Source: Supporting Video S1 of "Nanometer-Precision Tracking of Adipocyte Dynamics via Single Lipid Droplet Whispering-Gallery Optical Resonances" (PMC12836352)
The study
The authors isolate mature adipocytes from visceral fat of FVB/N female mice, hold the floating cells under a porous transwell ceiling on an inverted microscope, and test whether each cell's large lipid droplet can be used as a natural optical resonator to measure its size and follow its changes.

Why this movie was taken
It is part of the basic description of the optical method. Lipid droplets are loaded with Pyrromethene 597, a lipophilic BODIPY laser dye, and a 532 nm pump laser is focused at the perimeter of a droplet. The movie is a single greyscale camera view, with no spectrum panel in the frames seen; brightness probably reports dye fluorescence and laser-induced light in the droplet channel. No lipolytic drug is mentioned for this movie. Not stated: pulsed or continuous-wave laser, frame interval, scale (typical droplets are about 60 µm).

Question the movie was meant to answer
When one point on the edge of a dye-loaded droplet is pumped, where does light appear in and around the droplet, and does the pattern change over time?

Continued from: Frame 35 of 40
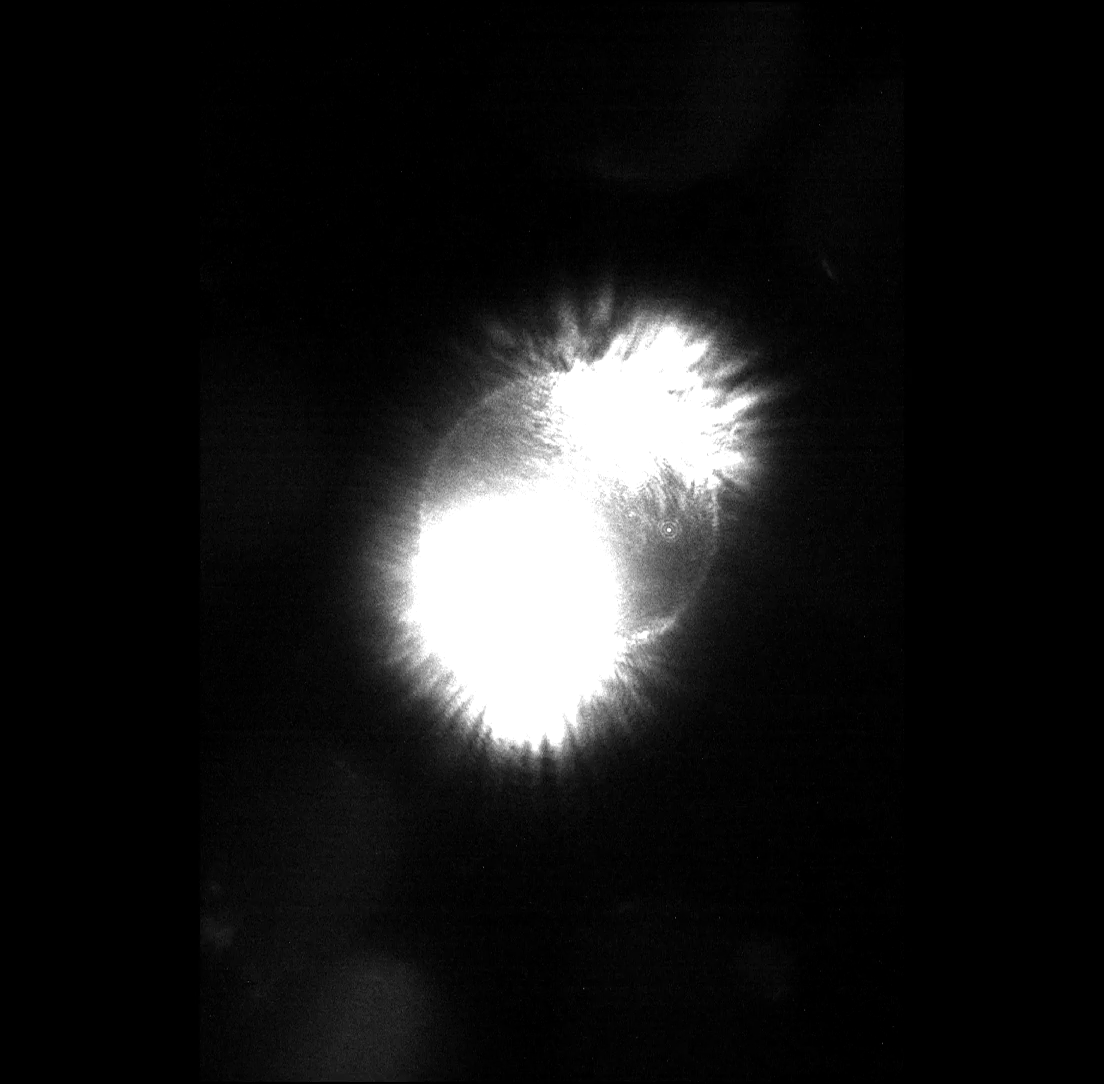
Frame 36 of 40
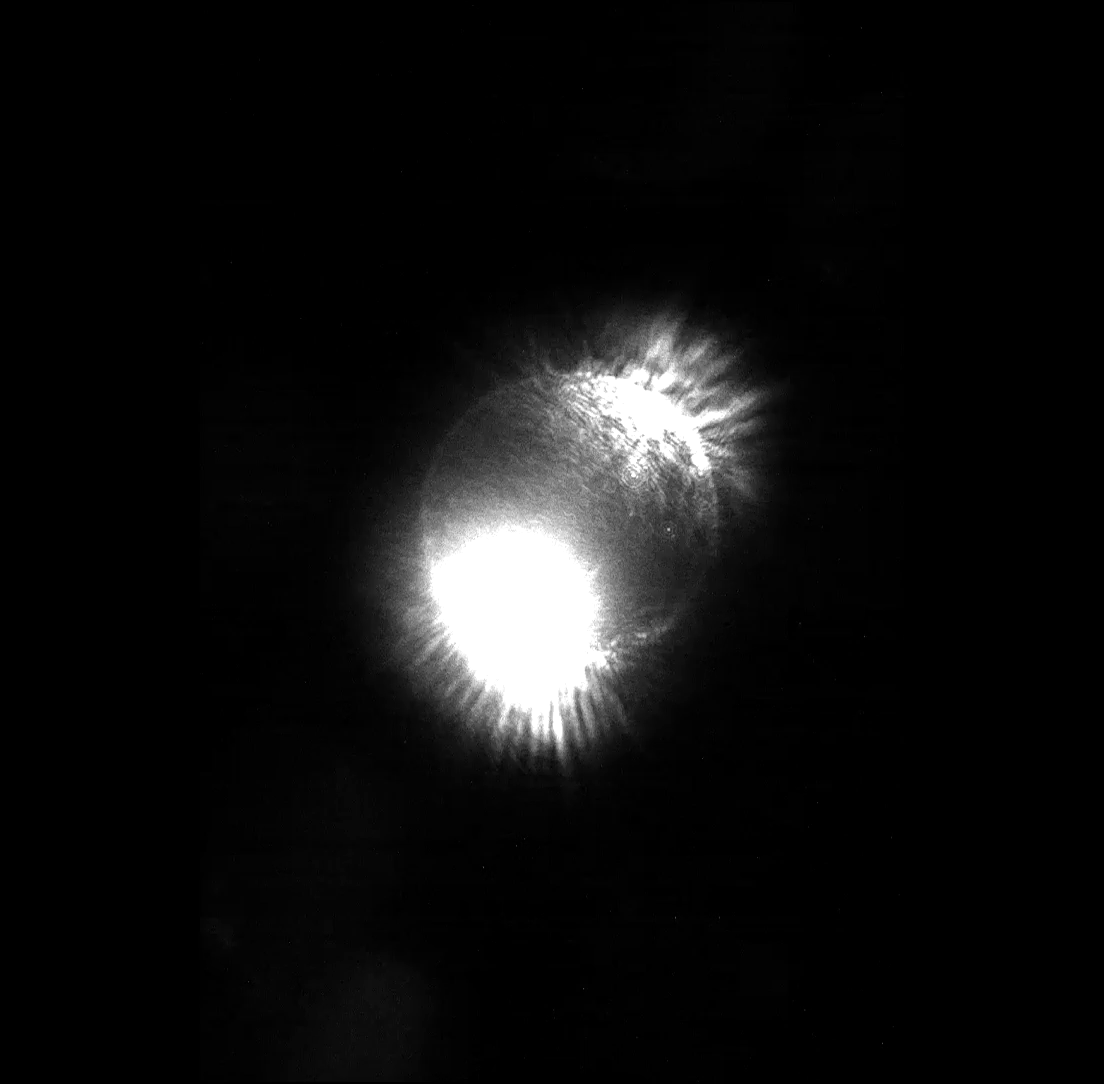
The adipocyte's triglyceride store keeps its size and round outline as the brightness of the whole field halves again, so nothing marks the bright frame as harmful to the cell. Within one frame the pumped lipid, the far rim, the core haze and the out-of-focus neighbours all return to their usual level, and the streaks sharpen again. As after frames 3 and 24, a return to the normal exposure explains this most simply. The three bright frames are unevenly spaced, which gives no sign of a rhythm in the cell.

In the cytoplasmic shell, the streak beside the pump breaks into faint points while a spot nearer the pump emerges from the glare, probably the same inclusions or organelles. The far exit contracts to the rim, exposing grains that slant across the light's path and reach well into the lipid, and the rings lost in glare return in place.

Part of the lipid–cytoplasm boundary stays traceable as a thin arc, no more and no less distinct from its surroundings than in earlier frames, so resonance remains unproven.

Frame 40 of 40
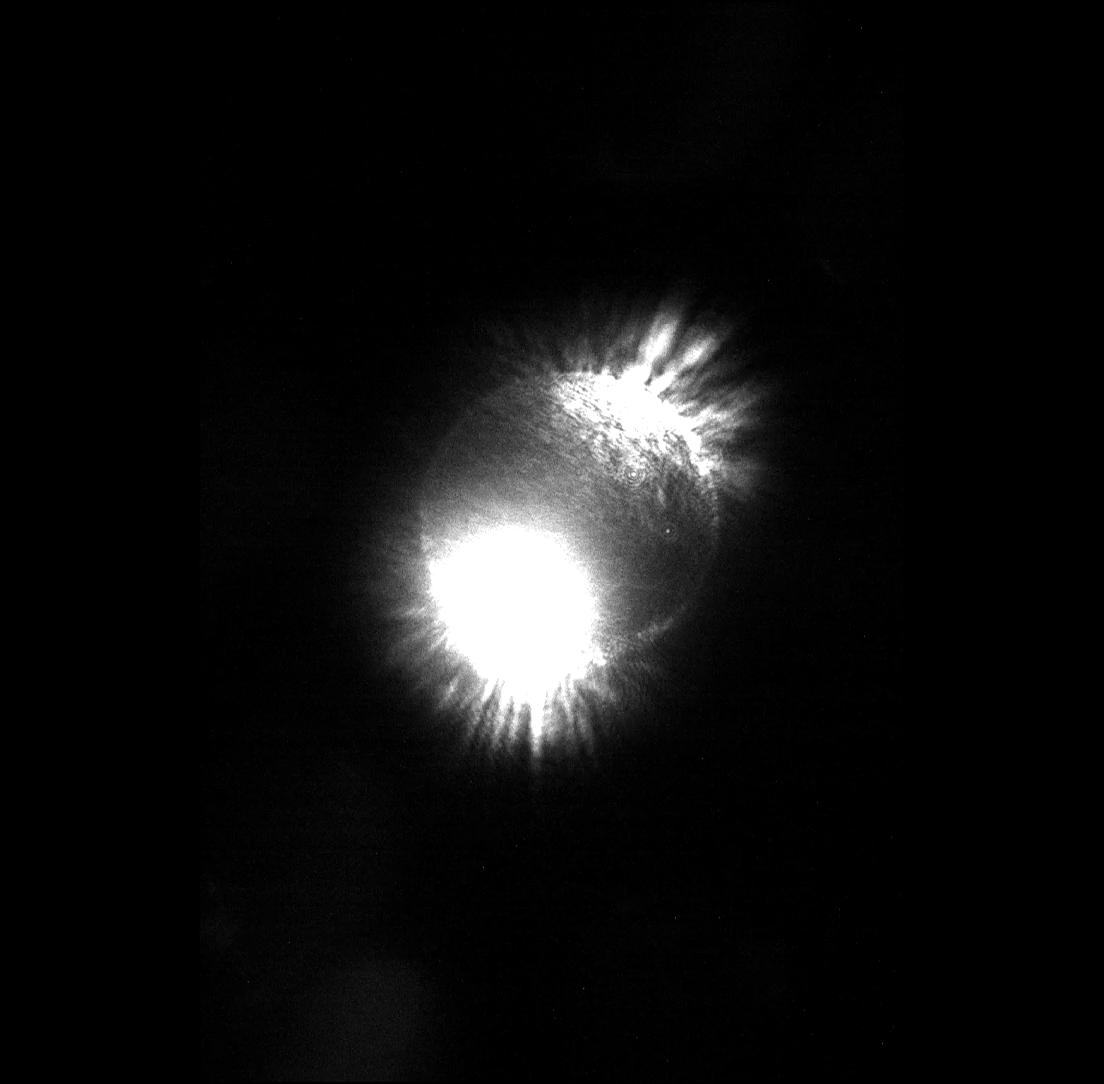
The adipocyte ends the movie with its triglyceride store at the size and roundness it began with: the fitted diameter is steady to within about 0.3%, where a 1% change would show. There is no visible sign of lipolysis, leakage or damage from pumping, and the glow beside the pumped lipid has not fallen overall, so the dye shows no net bleaching. Finer size changes would need a spectrum to detect.

Light from the pumped lipid still leaves mainly at the opposite rim. By frame 40 a few outward streaks dominate there, within earlier flicker. In the cytoplasmic shell, the spot nearest the pump strengthens at frame 38 and then fades, while a faint streak farther along the rim persists, probably the same inclusions or organelles lit in changing proportions. The sharpest ringed speck has wandered by roughly 1% of the droplet's diameter while the droplet stayed put, so it is probably a small particle or inclusion in the sample, not dust fixed in the optics.

The streak pattern of one frame resembles the next little more than one some 30 frames away, apart from a part that always recurs. Slow rolling or steady warming should make the pattern drift, so the flicker is probably faster than the frame interval. Circulating modes remain unproven from these images alone.

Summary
A mature white adipocyte stores triglyceride in one large droplet, with its cytoplasm squeezed into a thin shell. Surface tension rounds the droplet, and its higher refractive index lets it guide light from Pyrromethene 597 when pumped. Throughout frames 1–40 (frame interval not given), the droplet's diameter stays steady to within about 0.3%, with no visible lipolysis, leakage or damage. Light leaves mainly from the pumped lipid and the roughly opposite rim, and both sites hold their places.

The fine pattern never settles. A recurring part persists, but the rest is redrawn in every frame without slow drift. Scatterers in the shell beside the pump fade and return at the same points, flaring at frame 31, so the cell probably rolls very little. The whole field, including neighbouring material, doubles in brightness at frames 3, 24 and 35 and recovers one frame later. The streaks lose contrast in those frames as if two patterns had been added, so a doubled camera exposure is more likely than a pump surge. Smaller joint changes, such as the dip at frame 20, more probably reflect excitation. In the ordinary frames the glow beside the pumped lipid shows no overall decline, so there is no net bleaching. Ringed specks return in place; the sharpest wanders by about 1% of the droplet's diameter, so it is probably a particle or inclusion in the sample, not fixed dust.

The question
The movie answers this partly. It shows clearly where light appears: in a saturated region at the pumped edge, on the opposite rim with grains inside the lipid and streaks outside, and at weaker spots along the shell (frames 1, 7, 31, 40). The grains through much of the core lie across the line from pump to far rim and do not follow the boundary, which fits light crossing the core. Brightness and fine pattern change while the main sites persist (frames 7, 21, 31, 40). Thin arcs trace parts of the boundary in every frame, at most slightly brighter than the lipid beside them, and no even, bright ring closes. Refraction, scatter and fluorescence could explain the images, and saturation could hide lasing. Resonance is compatible with them but needs a spectrum.

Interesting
The shell beside the pump holds scatterers that return in place (frames 12, 17, 31). They could be small secondary droplets, mitochondrial clusters or the nuclear bulge: primary human adipocytes carry small surface droplets with mitochondria gathered around them [PMC7595579], and the paper's viability movie shows a nucleus at one side of a cell. I am fairly confident that they persist, but not of their identity. Confocal imaging with DNA, mitochondrial and perilipin-1 labels could identify them.

The speckle changes while the droplet stays still, and it changes faster than the frames sample it. Organelle motion in the shell could contribute, making speckle a readout of cytoplasmic activity, but pump instability, vibration or lipid heating may explain it all. My confidence is low. Fast imaging of live, ATP-depleted and fixed cells with cell-free triglyceride droplets, at steady monitored power and fixed exposure, would separate these.

Emission from the pumped side does not decline over the movie. Dye diffusing through the core may replace bleached molecules, or little bleaching may occur. My confidence is low because power varies and the pumped spot saturates. Unsaturated bleaching and recovery measurements at steady power, in large and small droplets, could test this.

